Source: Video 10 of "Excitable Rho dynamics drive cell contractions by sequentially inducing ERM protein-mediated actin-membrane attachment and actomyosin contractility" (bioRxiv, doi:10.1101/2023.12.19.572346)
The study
The authors film single, sparsely plated HT-HUVEC (human umbilical vein endothelial cells immortalised with hTERT) on collagen-coated glass. Without directional cues, the cell edge moves outwards and inwards at random. They use fluorescent reporters to relate the activity of the small GTPase Rho, and of proteins acting downstream of it, to these edge movements.

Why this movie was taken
It follows Rho activity and non-muscle myosin II together in one cell, with no drug added. The cell stably expresses two reporters. Left ("Rho sensor"): RhoB FRET sensor shown as the FRET/CFP ratio, scaled 0.7 to 1.3, within a mask of the cell; the colours appear to run from blue (low) to yellow (high), though no colour bar is shown. Right ("MLC"): mRuby3-tagged myosin regulatory light chain in greyscale; it is cytoplasmic when inactive and forms distinct puncta when incorporated into myosin filaments. Frames are 15 s apart, 200 frames, clock 0 to 49 min. Scale bar 20 µm.

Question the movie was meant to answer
Where and when do Rho activity and myosin signal change, relative to each other and to movements of the cell edge?

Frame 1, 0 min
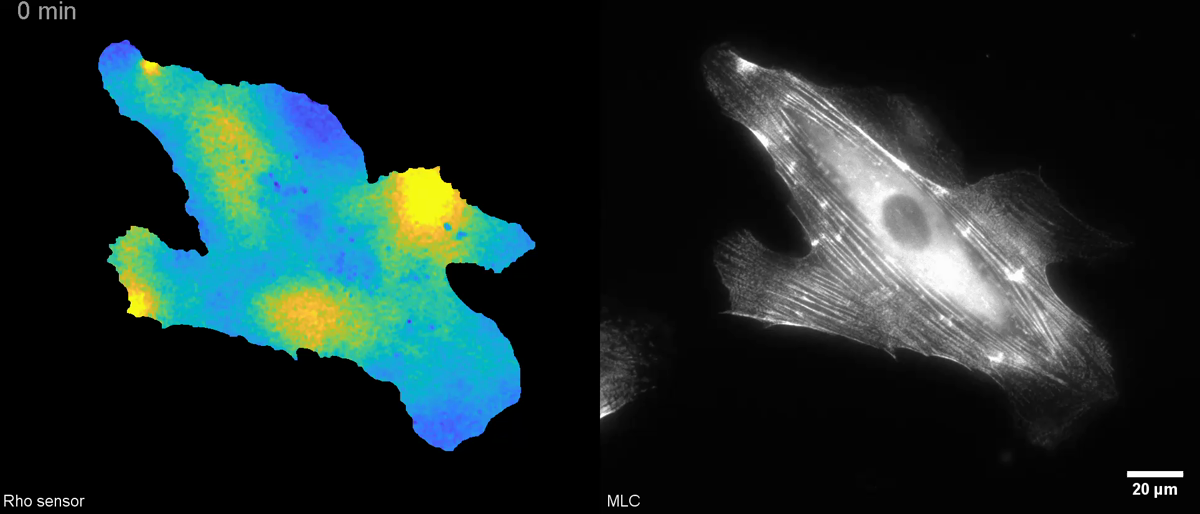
This single endothelial cell has no neighbours in contact and no directional cue, so each stretch of its edge can extend or retract on its own. Rho is switched on by GEFs and off by GAPs, and the FRET ratio reports the local balance between them. From other work, active Rho acts through ROCK to raise myosin light chain phosphorylation, so that myosin II assembles into filaments that pull on actin. The movie asks whether Rho, myosin and edge movement change together or in sequence.

At the start, Rho activity is already split into separate zones. It is strongest in a patch reaching the edge of one side lobe, with weaker zones on both flanks of the cell body and small hotspots near two extremities. Several broad, rounded lobes have low Rho and little myosin, as expected of protruding lamella, though one frame cannot show movement.

Myosin follows a different pattern: it fills beaded stress fibres along the cell's long axis, beside a diffuse pool around the nucleus that is probably unassembled and partly reflects cell thickness. The lobe with the highest Rho holds only faint, fine myosin puncta. Its Rho may have risen too recently for filaments to build up, which later frames can test.

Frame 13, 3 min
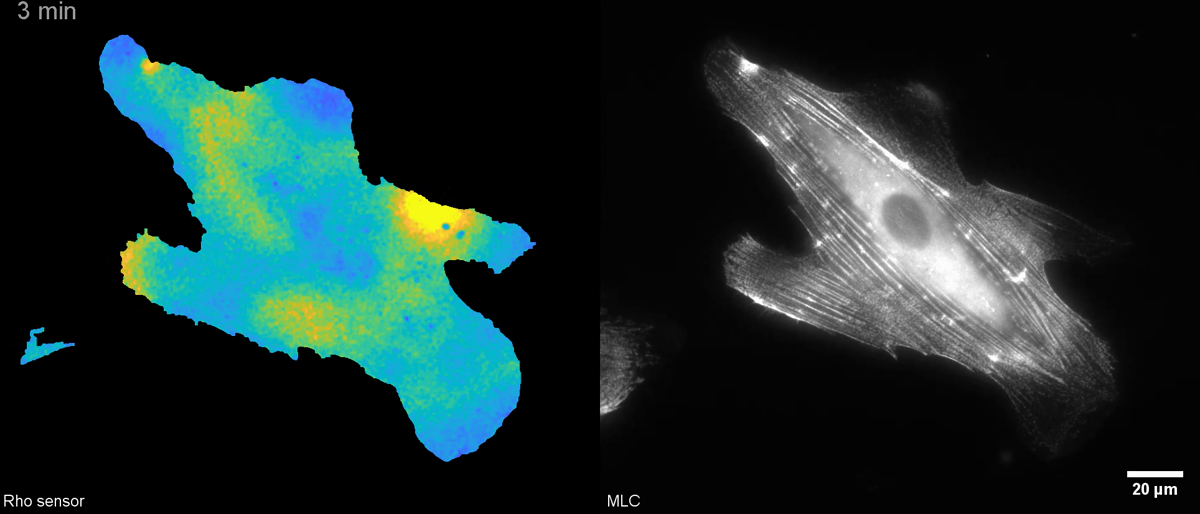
The cell pulls in its two Rho-rich side lobes while most low-Rho edge pushes outwards. The clearest protrusion is the low-Rho upper lobe, whose corner advances about 7 µm in 3 min, probably by actin assembly; the low-Rho tail gains about 4 µm and the upper tip about 1 µm.

In the lobe with the highest Rho, activity was already high before the ragged edge moved in by about 9 µm and straightened, and it stays high throughout. Its myosin puncta now line up into thin fibres beneath that edge, weak support for filaments assembling after Rho rises, although the rise itself came before the movie. ROCK-driven contraction is the likely link, but loss of adhesion could also let the edge recoil. The smaller lobe on the opposite side retracts too, keeping a weaker Rho zone at its withdrawing tip while its myosin fibres become more distinct.

The match is imperfect: one flank of the upper lobe draws in slightly with only moderate Rho. The lower flank's Rho zone, set inside the edge, weakens without clear retraction, suggesting that Rho's position matters as well as its level.

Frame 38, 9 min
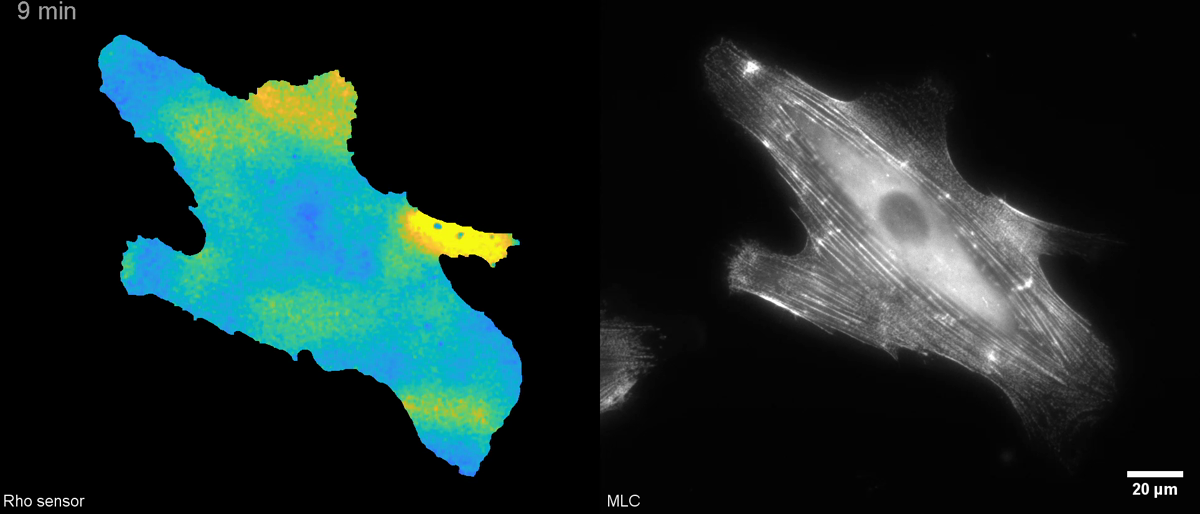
The cell now switches Rho on in regions that had been low and lets it fall elsewhere. In the upper lobe, Rho rises behind a low-Rho rim at about 5 to 6 min, then fills the lobe to its edge. The corner was still advancing when this began; it stops at about 7 min, a minute or two after the rise, and has slipped back by about 1 µm at 9 min. One shoulder draws in and the outline becomes angular, while myosin remains fine puncta. Rho activation therefore accompanies the arrest of protrusion here, well before any strong myosin build-up or large retraction.

The lobe with the highest Rho shows a later stage: its active zone spreads into the formerly low-Rho tip as the outer edge collapses inwards, and myosin brightens at its base. ROCK-driven assembly probably contributes, though compaction could also concentrate myosin.

In the tail, a Rho band forms from about 5 min behind a low-Rho tip that advances another 8 µm, then stalls at about 6 to 7 min while the sides narrow.

The small opposite lobe loses its Rho zone and its tip nearly stops retracting, yet its myosin fibres persist. The upper extremity likewise loses its Rho hotspot but keeps its myosin cluster, suggesting that assembled myosin outlasts the Rho signal.

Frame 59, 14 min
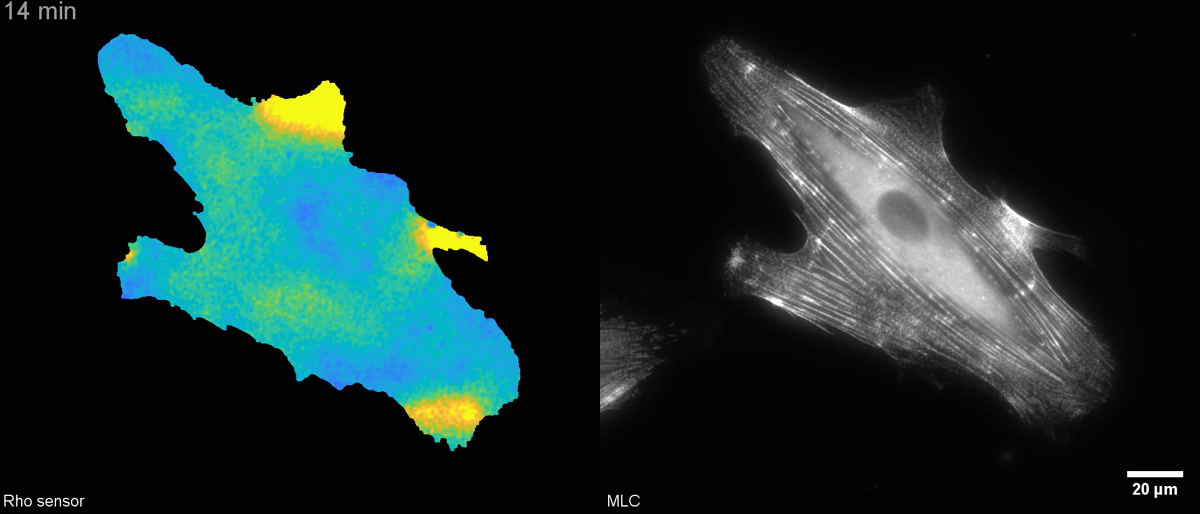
The tail switches from stalled to retracting, giving the clearest sequence so far. Its Rho band was already present when the tip stopped advancing; the tip slips back slowly from about 9 min and clearly faster from about 11 min, and the band strengthens as it shortens by roughly 10 µm. Myosin behind the tip rises from about 12 min, after withdrawal has begun, and is denser by 14 min, probably through ROCK-driven assembly, although compaction could contribute.

The upper lobe's Rho climbs to the top of the display range, and its corner continues a slow withdrawal of about 4 to 5 µm as myosin brightens gradually near its base. High Rho alone is therefore not followed at once by collapse. The high-Rho side lobe keeps shrinking to a thin strip, with myosin strongest at its base, not at the Rho-rich tip.

Meanwhile the low-Rho lower flank advances, as does a small low-Rho bulge beside that lobe. The upper extremity's myosin cluster fades minutes after its Rho hotspot disappeared, consistent with delayed filament disassembly.

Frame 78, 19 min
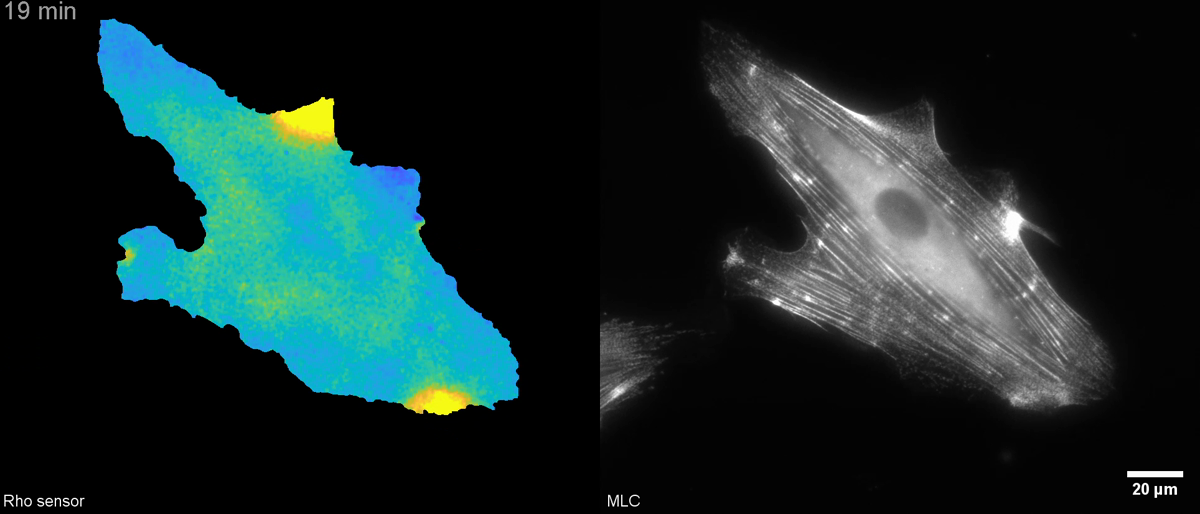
The tail completes its retraction, withdrawing by roughly another 12 µm, fastest early on. Its low-Rho rim disappears as the intensified Rho zone reaches the edge, and myosin condenses there into a dense cluster. This fits continued ROCK-driven filament assembly, although compaction must also concentrate myosin.

The high-Rho side lobe collapses to a short spike. Its abrupt loss from the Rho map is mainly the mask dropping a thin strip that the myosin view still shows, so it is not evidence of Rho switching off. At the lobe's base, still measured, Rho does fall to near background while myosin is at its brightest, strengthening the idea that filaments outlast the signal.

The upper lobe draws in by about 6 µm with Rho still at the display maximum. The upper extremity does the opposite: Rho falls in its neck and its tip pushes out from about 17 min, as does the low-Rho bulge. The opposite lobe keeps a tiny Rho hotspot without clear retraction.

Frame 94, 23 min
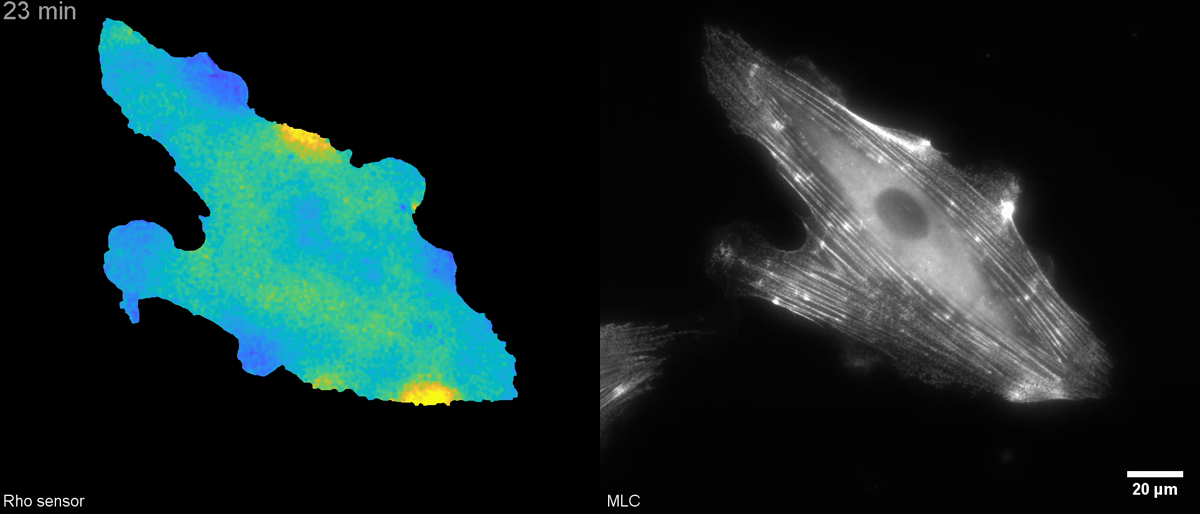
The upper lobe finally collapses, completing the slow sequence first seen when Rho rose there at about 5 to 6 min. Its corner withdraws roughly 14 µm, accelerating towards the end. Rho stays at the display maximum until late, then shrinks to a weaker strip as myosin condenses along the flattened edge. Accumulated filament tension overcoming adhesion could explain the late acceleration, while compaction adds to the brightness.

The tail helps separate those two effects. Its edge moves only another 2 to 4 µm, yet its bright myosin area grows nearly fourfold beneath the persisting Rho zone, so myosin keeps concentrating after most of the shortening is over, as expected of continued filament assembly or recruitment.

Rounded low-Rho bulges with little myosin push from both flanks, probably driven by actin assembly, though contraction-driven pressure could help. In the opposite lobe, the edge advances from about 20 min past the small Rho hotspot, which fades in place as the myosin cluster disperses. A neighbouring cell's thin, myosin-poor lamella reaches this lobe's lower corner at about 20 to 21 min, so contact could also influence it; the low-Rho spike there on the Rho map is probably that lamella. The bulge beside the collapsed lobe regains moderate Rho while still extending slightly.

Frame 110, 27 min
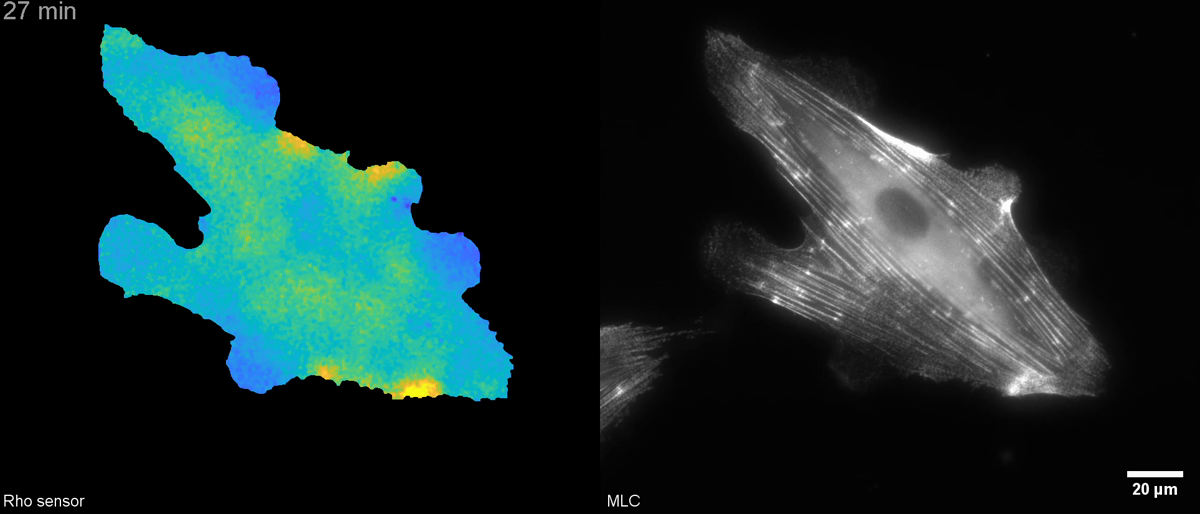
The cell now shifts toward protrusion where Rho is low: the bulges on both flanks keep spreading, the one below the upper extremity by roughly 10 µm and the one below the old side lobe by nearly as much. They contain little myosin, as expected if actin assembly drives them.

Along the flattened edge of the collapsed upper lobe, the Rho zone shrinks and weakens while myosin stays in a bright, continuous band. The tail goes further: its Rho zone shrinks by about a third, yet its myosin still intensifies along an edge that has almost stopped moving, so compaction by retraction is a poor explanation there. At the base of the first collapsed lobe, where Rho fell earlier, the myosin cluster is now smaller, probably through disassembly.

A new Rho zone appears on the upper shoulder of the bulge beside that lobe at about 26 min, after its extension had stalled. The shoulder flattens slightly, with no clear myosin build-up yet, so whether full retraction follows remains to be seen.

On the lower flank, a second Rho hotspot sharpens, and the edge between it and the tail's persistent zone draws in by a few µm. The tail's outer corner also begins to withdraw at about 26 min.

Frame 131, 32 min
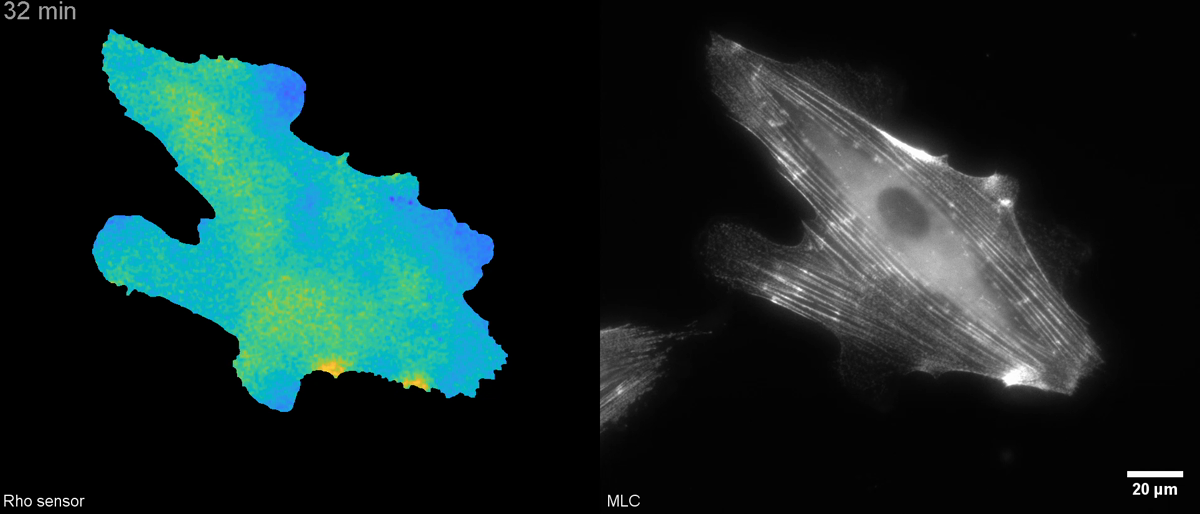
The cell now switches Rho off along the edge that collapsed earlier. On the old upper lobe's border, the remaining zone fades by about 30 min; the myosin band outlasts it and keeps a bright core, but its bright area has begun to shrink, by about a quarter. The bulge's shoulder answers the open question: its Rho falls within a few minutes, its edge draws in only slightly, and a small myosin cluster builds up, reaching its largest extent at about 30 to 31 min, some 3 to 4 min after Rho peaked. Because the edge hardly moved, compaction is an unlikely cause, so this is cleaner evidence that myosin lags. Brief Rho activation may limit retraction.

Low-Rho protrusion refills neighbouring edge. The bulge below the upper extremity extends roughly 9 µm sideways, fastest after 30 min, toward the fading upper zone, while moderate Rho appears behind its ragged, slightly retreating top. The bulge beyond the old side lobe fills the notch where the myosin cluster dims. The lower-flank bulge advances about 7 µm at its tip as Rho rises along its trailing side.

The tail's Rho zone weakens but its myosin stays dense. Its outer corner withdraws by about 6 µm with only modest local Rho, perhaps pulled by that adjacent myosin.

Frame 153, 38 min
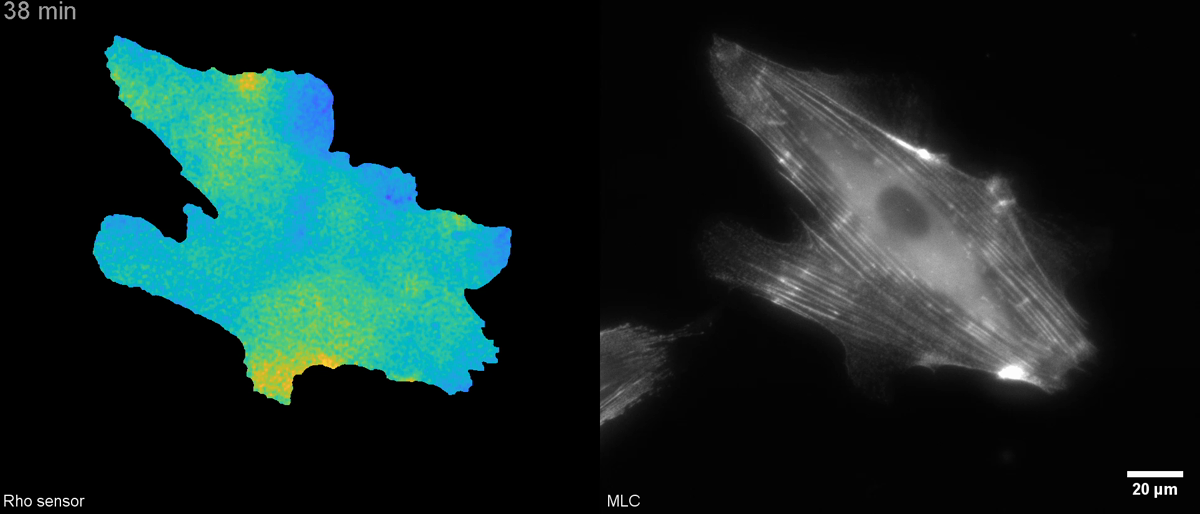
The cell now turns Rho on in parts of its recent protrusions while neighbouring edge keeps extending. In the lower-flank bulge, which stopped advancing at about 32 to 33 min, moderate Rho spreads from the trailing side into the low-Rho tip by about 34 to 35 min, then intensifies through the whole bulge by 38 min. Both sides draw in and the tip slips back only a few µm, with no clear myosin build-up, so it resembles the early stage of the upper lobe's collapse.

Below the upper extremity, a Rho hotspot sharpens from about 34 min behind the top edge, which retreats some 5 µm, while the low-Rho side advances roughly 10 µm. Opposing Rho states within one protrusion suggest very local GEF and GAP control. The outer bulge similarly gains weak Rho on its shoulder as its low-Rho tip extends.

The tail's hotspot fades but its myosin stays dense, only slowly shrinking, and its ragged corner withdraws further at low Rho, perhaps under that lasting tension. The old upper lobe's myosin band thins further as nearby low-Rho edge creeps outwards, consistent with slow filament disassembly; slight defocus near the end exaggerates the loss.

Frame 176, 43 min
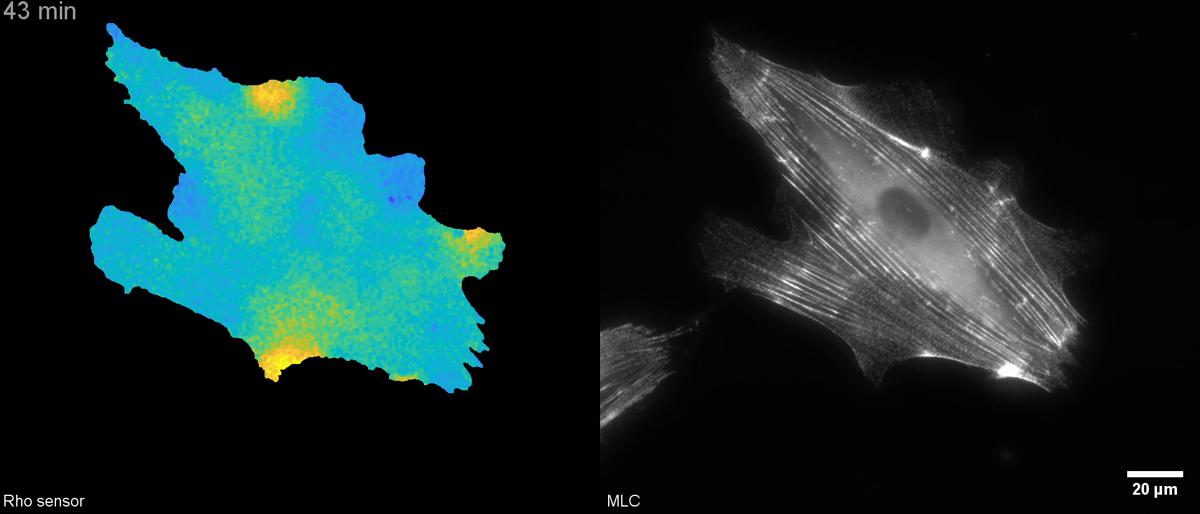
The lower-flank bulge moves from Rho activation into retraction. Its Rho rises to near the top of the display range by about 40 min, while the active zone narrows toward the edge. The blunt bulge tapers to a point and its tip withdraws by about 4 µm in the myosin view; the larger shift in the Rho map partly reflects the mask losing a thin spike. Myosin there is still mostly fine puncta, perhaps slightly denser, so Rho again leads any major filament build-up.

The outer bulge follows: Rho strengthens on its shoulder, then spreads into its formerly low-Rho tip, which stalls and slips back about 3 µm. Below the upper extremity, the hotspot enlarges and shifts toward the advancing low-Rho side, which gains roughly 10 µm. GEF recruitment may be tracking the lamella as it ages.

Low-Rho protrusion also fills the notch beside the opposite lobe. Myosin thins further at the old upper-lobe band but persists in the tail, where only a thin Rho strip remains.

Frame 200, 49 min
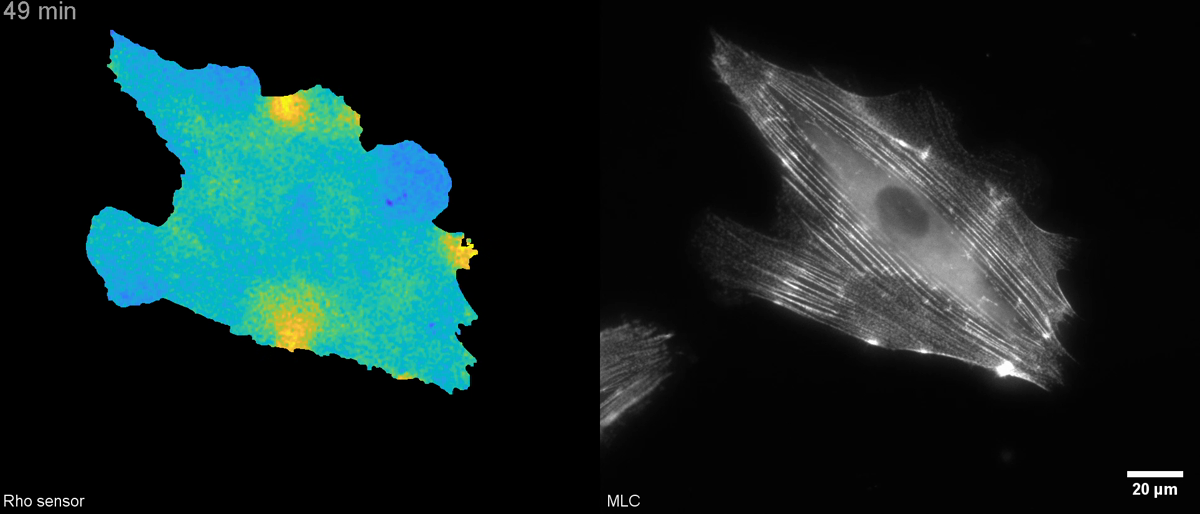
The lower-flank bulge completes the retraction that began after its Rho rose. Its pointed tip withdraws by a further 11-14 µm, fastest before about 46 min, leaving a flattened edge. Myosin condenses into bright spots there only late, so Rho leads again, though compaction contributes. Rho remains high but its zone rounds up and its peak eases off the edge, perhaps the start of shut-off.

The outer bulge follows: Rho fills it and nears the display maximum before its tip draws in by roughly 8-10 µm. Its ragged final outline partly reflects the mask losing thin lamella.

Below the upper extremity, the low-Rho side stops advancing at about 44 min, when its Rho has barely left its lowest level. Rho then climbs steadily there to moderate levels by 49 min, as the edge slips back about 2 µm. Rho may therefore consolidate a pause rather than cause it.

Between these active zones, the lowest-Rho bulge extends about 9 µm, and new low-Rho edge emerges beside the hotspot. The neighbouring cell's thin process has clearly drawn away from the opposite lobe by about 45 min, and a small low-Rho bulge pushes from that corner from about 47 min. The tail's shrinking myosin cluster still outlasts most of its Rho. Across the movie, the usual order is Rho, retraction, then accumulated myosin; causality remains untested.

